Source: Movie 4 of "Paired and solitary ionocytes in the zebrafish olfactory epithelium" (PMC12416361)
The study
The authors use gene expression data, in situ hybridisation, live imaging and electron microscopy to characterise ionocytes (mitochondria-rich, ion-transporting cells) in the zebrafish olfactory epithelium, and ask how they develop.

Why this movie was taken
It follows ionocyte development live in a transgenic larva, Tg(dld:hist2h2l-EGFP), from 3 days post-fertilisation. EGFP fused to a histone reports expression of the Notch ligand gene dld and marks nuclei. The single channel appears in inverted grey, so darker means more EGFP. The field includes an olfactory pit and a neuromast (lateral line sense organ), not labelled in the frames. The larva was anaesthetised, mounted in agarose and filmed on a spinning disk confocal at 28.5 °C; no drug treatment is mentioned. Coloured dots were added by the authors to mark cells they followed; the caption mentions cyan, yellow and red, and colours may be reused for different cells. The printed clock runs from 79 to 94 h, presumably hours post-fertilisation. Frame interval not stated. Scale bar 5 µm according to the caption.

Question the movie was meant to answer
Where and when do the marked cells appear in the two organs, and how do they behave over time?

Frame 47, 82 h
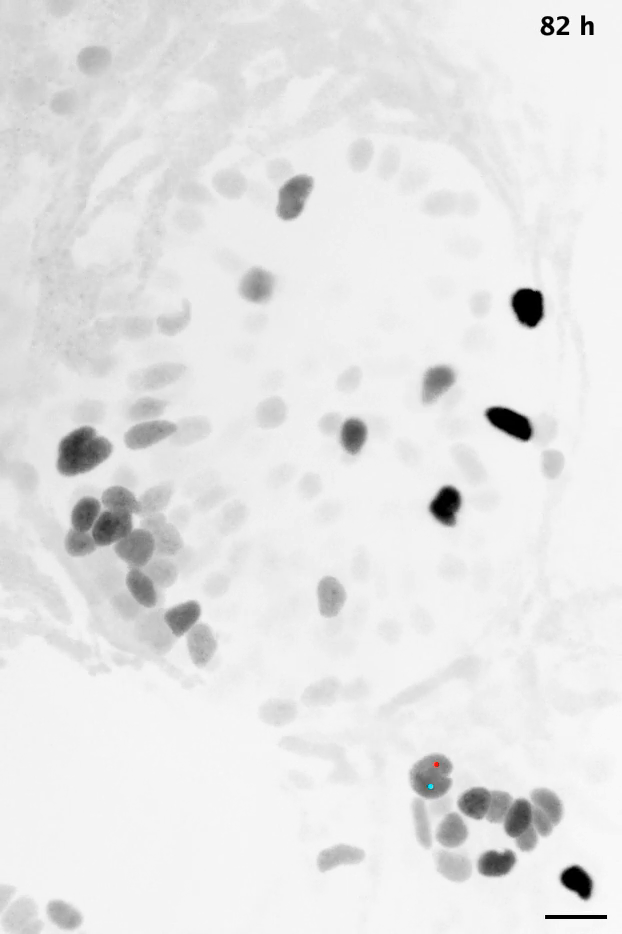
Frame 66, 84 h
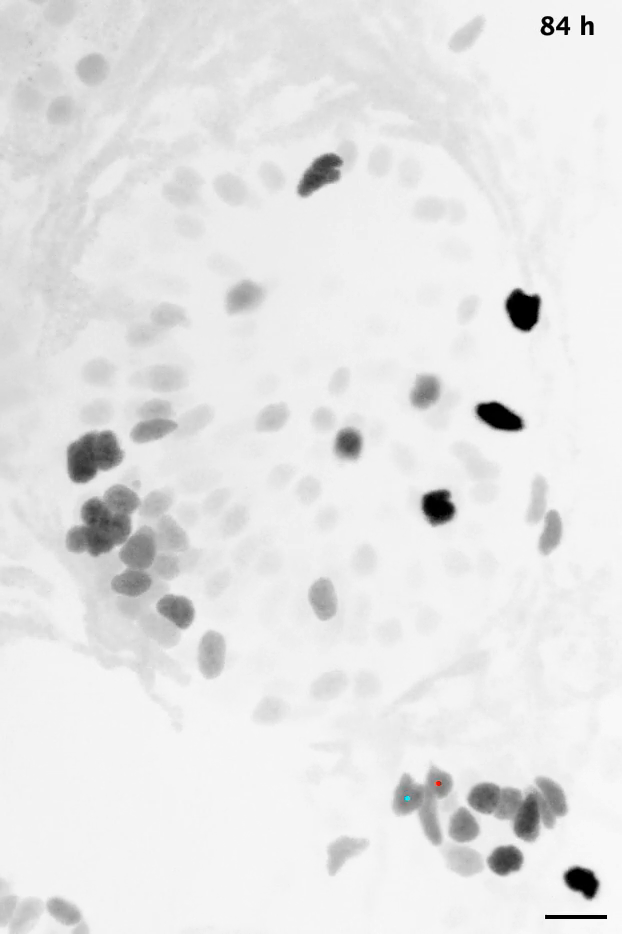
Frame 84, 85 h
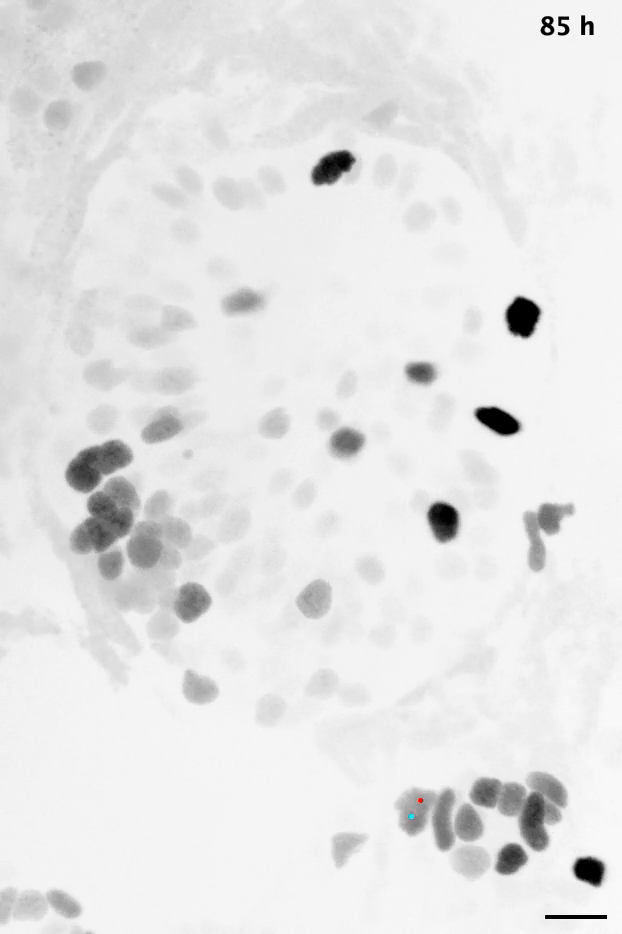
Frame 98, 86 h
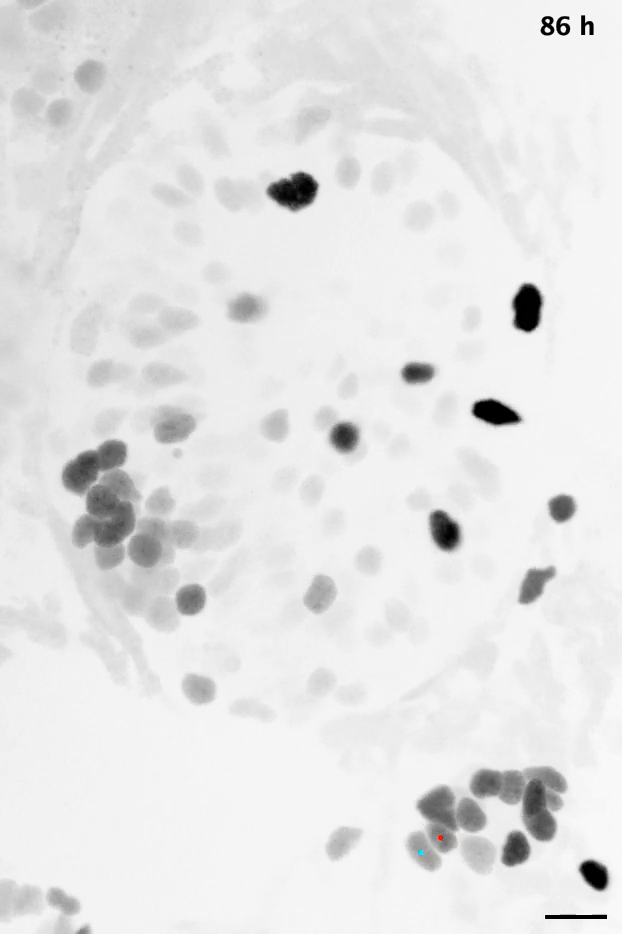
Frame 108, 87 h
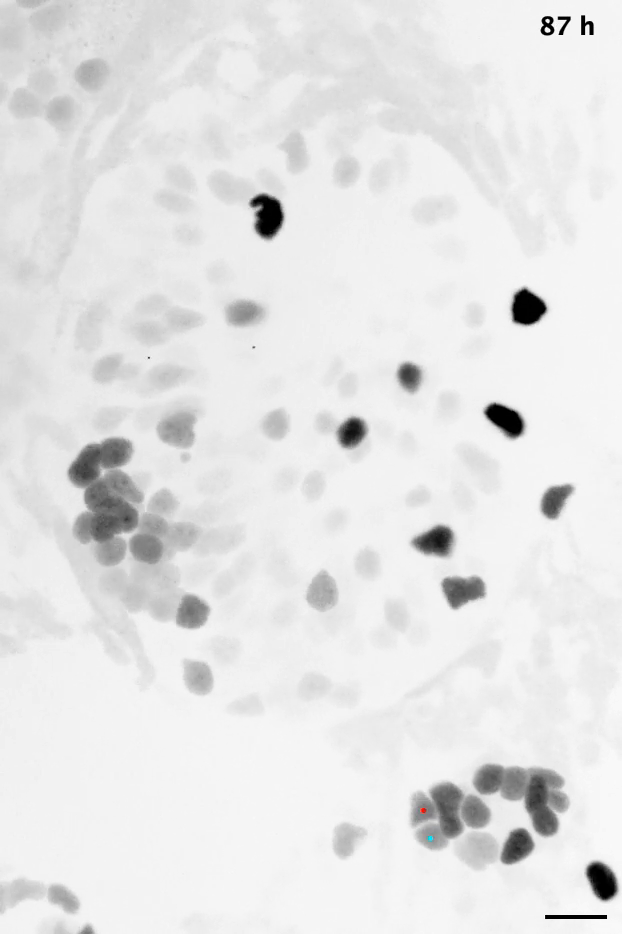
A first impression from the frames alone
A pair that starts unequal ends with both cells intensely labelled, unlike a simple one-high, one-low outcome. The frames show a darker leader and a paler follower at 83-85 h, then similar levels by about 86-88 h, and both intense by 94 h although far apart. In neuromasts the partners are reported to diverge into dld-high and dld-low cells. Here the early difference shrinks and the cells separate. Inference: the two may share a fate, inequality may be reversible once contact is lost, or each cell may become the high member of a new pair. The darkest levels are clipped in the display, so a remaining difference could be hidden.

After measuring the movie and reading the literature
Two split-up pit nuclei both turn bright
In one zebrafish larva, two neighbouring cells at the edge of the nose pit switched on the same reporter about an hour apart, travelled together, parted and both became very bright, while the two pit pairs marked by the authors ended with one bright and one dim cell.

First, the limits: this is one event, two cells, in one larva. No fate marker, Notch reporter or lineage label is present, so cause and identity are untested.

The event is real. At about 81-82 h two pale nuclei appear beside a saturated nucleus at the pit's outer edge. No mitosis is visible, so calling them sisters is inference. They move down the margin together, the leader darker; at most unequal the follower has 0.43 of the leader's signal. At frames 82-86 they part in full view, with no exchange of identity. The follower draws level by about frame 113 and is about 10% above at frames 128-147, a margin that depth or shape could produce. Nothing is clipped before frame 128; the final equality at 94 h is clipped and uninformative.

Comparison pairs are mixed. Both marked pit pairs end high/low: 0.40 in movie 4, about 0.15 in movie 5. That matches the published neuromast outcome for this reporter. But the marked neuromast pair in movie 4 stays near equal, and the top pair of movie 5 converges before diverging. So convergence alone is not unusual; convergence followed by parting with both bright was seen once, and in 0 of 1 other informative movie.

The ordinary account is staggered onset. Between frames 60 and 84, side by side, the cells gain signal equally (2.59 and 2.58 grey per frame), and the follower's curve is the leader's delayed by 15 frames, roughly an hour, up to frame 100. With stable histone-EGFP a head start fades. The follower's fast rise begins before the cells part, which argues against release by loss of contact. Two measurements go against a pure lag: the follower's early plateau could be inhibition, and the leader slows after parting, so the delayed curve misses by 21 grey later. Depth, nuclear stretching and possible gamma prevent reading this as transcription.

Each cell ends by another labelled nucleus: the leader by the old saturated one, the follower by a dimmer one already brightening since about frame 106. That would suit the complexes seen by electron microscopy, but contact is in projection only. Solitary NCC-like ionocytes remain a serious rival.

The paper says pairs appear at the edge and brighten, without this couple. The nearest paper opened is PMC11528218; what is left as new is one couple that levels and parts. Peloggia 2021 was not available. The deciding test is unsaturated z-stacks with a Notch reporter, then foxi3a, trpv6 and slc12a10.2 in situ.

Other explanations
Likelihoods overlap.
1. Both are solitary NCC-like ionocytes (~25%). For: peripheral, unpaired, no Notch reporter, increasing at 3-4 dpf. Against: dld in NCC-like cells not shown in what I read; pit orientation unclear; both finish touching an EGFP nucleus.
2. High/low decision reversed on loss of contact (~12%). For: B sat at 19-30 grey at f46-62 while A rose, and A slows after parting while B does not. Against: B was already rising as fast as A at f60-84, side by side and before parting; the early plateau is equally a late onset.
3. Partner exchange, each becoming the high member of a new complex (~15%). For: new neighbours; 3- and 4-cell complexes by EM. Against: 1 of 2 new neighbours is itself saturated; contact seen only in projection.
4. One ordinary pair caught before it diverges (~10%). For: S5 top pair. Against: the cells are far apart at the end.
5. Artefact (~5%). Clipping, parting swap and global gain are tested and insufficient. Depth and gamma are not testable here; gamma (allowed by Methods) would change ratios, lag fit and slopes but not which nucleus is darker.

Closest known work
PMC11528218 (Peloggia 2024; opened) is nearest: same reporter in neuromasts, dld transiently in both daughters, asymmetric after division into EGFP-high (foxi3a+) and EGFP-low cells (45 pairs), stable histone-GFP. Same: two reporter-positive, unequal neighbours. Left as new: in 1 olfactory couple the inequality closes before clipping and the cells part, both bright.
PMC12416361 (source; opened): pit-edge pairs brighten; multicellular complexes by EM, without live history.
Peloggia 2021: not found in the searches, not opened; it could contain a similar case.
PMC1810426, PMC6459544 (abstracts only): Delta-Notch lateral inhibition selects skin ionocyte progenitors.

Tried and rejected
- Identity swap at the parting: rejected by consecutive frames.
- Clipping as cause of convergence: rejected, none before f128.
- Global gain: rejected as sufficient; controls drift modestly and in different directions.
- Lag alone: rejected after f100.
- Bright top nucleus in movie 4 as a second converging pair: rejected, one lobed nucleus.
- S5 marked pair as an early reversal: red is ahead at f96-104 (46 v 31), cyan at f108 (59 v 32). Exchanging labels before f108 makes both curves smooth, so the authors' dots may be swapped there; I do not count it either way.
- Dot-based values use a fixed disc and can include neighbours, most of all in the neuromast.
- S5 lower-margin pair leaves the field; not measured. Automatic splitting of the S5 top pair often merged. A's segmentation failed at f150-162, followed by eye.

